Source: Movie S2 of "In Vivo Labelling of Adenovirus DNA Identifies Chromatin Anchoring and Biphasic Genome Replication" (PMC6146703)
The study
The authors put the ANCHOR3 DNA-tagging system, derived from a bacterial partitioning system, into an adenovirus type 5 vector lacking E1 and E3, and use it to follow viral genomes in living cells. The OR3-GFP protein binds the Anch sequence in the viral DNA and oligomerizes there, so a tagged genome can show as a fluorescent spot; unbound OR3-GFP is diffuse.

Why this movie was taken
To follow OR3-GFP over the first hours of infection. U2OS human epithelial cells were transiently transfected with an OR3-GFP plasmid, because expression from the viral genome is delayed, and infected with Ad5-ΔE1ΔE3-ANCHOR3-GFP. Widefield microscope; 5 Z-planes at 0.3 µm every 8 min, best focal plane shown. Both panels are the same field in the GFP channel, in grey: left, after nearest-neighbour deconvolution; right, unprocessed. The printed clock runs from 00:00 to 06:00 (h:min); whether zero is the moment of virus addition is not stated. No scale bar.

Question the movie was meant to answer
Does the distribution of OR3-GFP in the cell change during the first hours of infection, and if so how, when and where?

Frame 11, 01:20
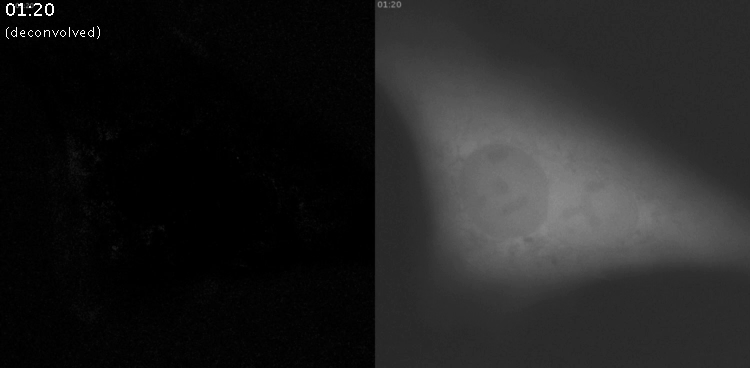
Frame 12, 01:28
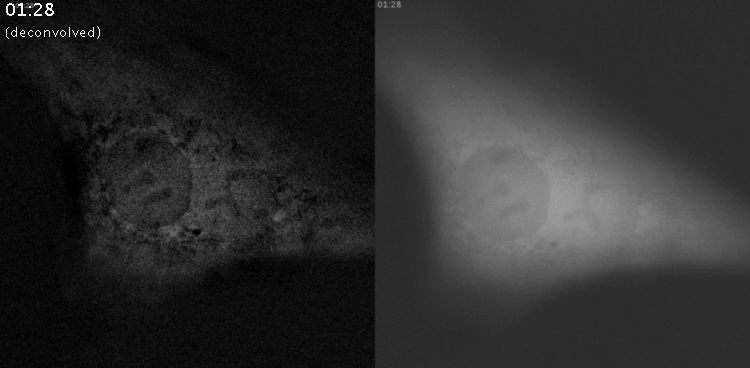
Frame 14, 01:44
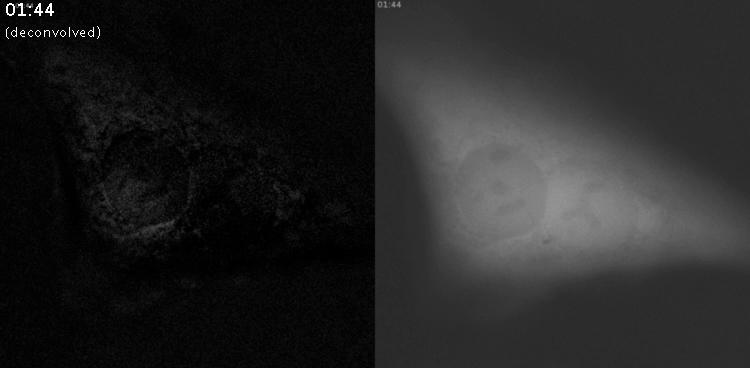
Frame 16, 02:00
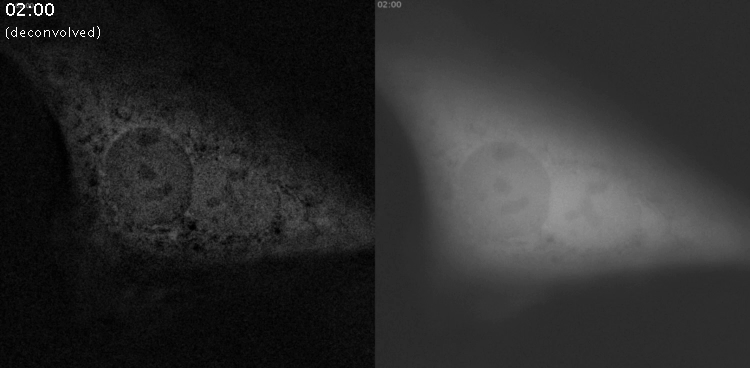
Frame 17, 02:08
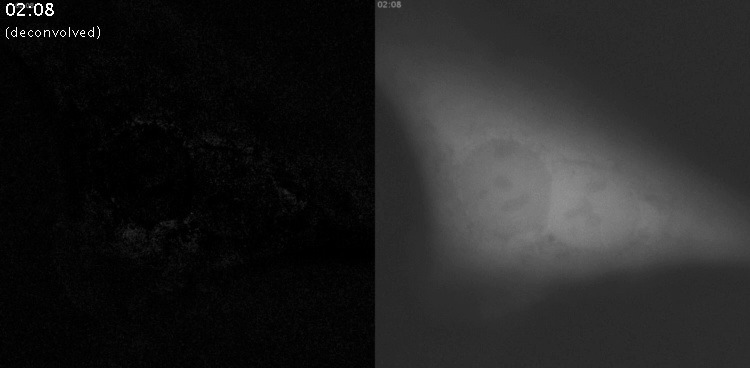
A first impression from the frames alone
OR3-GFP goes from no foci to a few long-lived foci at the nuclear rim. Seen: no persistent focus before frame 11, even in frames 5 and 7, where deconvolution strips away the haze and a dot should stand out. One faint point recurs from frame 11, several stand at the second nucleus's upper and lower rim by frames 24-25, and they persist to frame 46 with modest brightening. Knowledge: OR3 binds only accessible Anch DNA, and incoming adenovirus genomes reach nuclei through pores. Inference: these are probably single incoming genomes exposed at or just inside the envelope, seen without replication. Small aggregates remain possible, because viral DNA has no second label here.

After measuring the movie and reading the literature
Adenovirus DNA spots appear at the nuclear rim
In the one cell filmed, small lasting bright dots build up mostly along the edge of its second nucleus from about two and a half to three hours on the movie clock; they are best read as arriving virus DNA, as the authors already reported.

Three tests the claim needs could not be run: no second viral label exists in this cell, no Z-stack shows which side of the envelope a dot is on, and no time course of a virus without Anch is available. Everything below on Movie S2 is one cell with two nuclei.

Adenovirus delivers its DNA through nuclear pores. Here the DNA carries Anch, so OR3-GFP should gather on it once it is accessible. The first reader saw dots arise at the rim of the second nucleus and last to the end.

The dots are real. With a threshold scaled to noise, nucleus 2 averages about one bright peak per frame up to frame 22, then 3.7, 4.5, 6.8 and 6.7 in later windows, with at most 0.5 dark peaks in those windows. Of 299 peaks in frames 23-45, 174 recur in the next frame after registration, against 17 by chance, and some tracks last to frame 46. The outer zone is 2.2-6.7 times denser than the inner from frame 29, although a looser threshold showed no late rim excess.

Parts fail. There is no recurring point from frame 11; the first lasting track starts at frame 18. The early absence is firm only for clear spots: those half as bright are mostly missed. At the loose threshold, noise peaks reach half the count in some frames.

The reading rests on the paper's controls, one cell each. With Anch virus, 82% of TAF-Ibeta spots carry GFP, against 36% at matched positions; without Anch, none of about 58 do. Mock infection shows no intranuclear spots. The reader's refutation tests thus favour viral genomes. One genome per dot is inference, and the large spot at the right edge may be a cluster or an outside aggregate.

It is not new. The source says spots appear within 1 to 3 hpi, often close to the envelope, and stay put; Fig 2D marks them in this very cell, and Fig 3A shows incoming genomes at the rim in a fixed cell. PMC4557953 saw nearly immobile incoming genomes with TAF-Ibeta.

A timing point is left. OR3-GFP rises in nucleus 2 in the first hour, yet clear lasting dots come an hour or more later, and the paper's 1h28 arrows match only weak peaks that do not persist. Since dim dots would be missed early, this lag in one cell is only a lead.

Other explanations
1. OR3-GFP aggregates without viral DNA: about 5% for the set, higher for the large bright spot at the right edge of nucleus 2 from frame 25, which lies on the ellipse border. For: S1A and S1B show bright GFP blobs outside the nucleus, and S1B a median of 1 peak inside. Against: no intranuclear rim set in either.
2. Focus, deconvolution or compression artefact: about 2%. For: best focal plane changes from frame to frame, and 125 of 299 peaks fail to recur. Against: present in the raw panel, moving with the nucleoli, 174 recurrences against 16.6 by chance.
3. Genomes already there but too dim to see: about 30% that it shifts the apparent onset. For: nucleus 2 to cytoplasm ratio rises from 1.13 (frame 1) to 1.42 (frame 9), 1.75 (frame 25) and 2.17 (frame 46), and spots half as bright are mostly missed. It does not change what the foci are.
4. Several genomes per focus: cannot be excluded; the paper says of replicated-genome spots that they may contain more than one.

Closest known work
Nearest: PMC6146703 (the source, opened): same cell, same foci, same reading; it gives an earlier first appearance and no counts over time for this cell. PMC4557953 (opened, passages): incoming adenovirus chromatin live as EGFP-TAF-Ibeta puncta at 3 hpi with limited movement, and protein VII at the nuclear rim in fixed cells; other label, no hours-long onset. PMC6146708 and PMC11506174 (abstract openings only): ANCHOR in cytomegalovirus; click imaging of adenovirus replication. Left as new: only counts over time and a possible lag, in one cell.

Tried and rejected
A check (slow registration) returned nothing; redone in a check. Rejected: deconvolution product (raw panel used), chance recurrence (rotated null), a frame-11 start. Revised after a check: my first radial test at the fixed threshold showed no late rim enrichment; with the noise-scaled threshold it is 2.2-6.7 times, so rim bias is kept for brighter foci. Also revised: early absence now limited to clear spots. Could not be run: second viral label in this cell, Z-stack position against the envelope, time-course controls without Anch, different virus dose. Movies S3-S5 not opened (mitosis, replication).

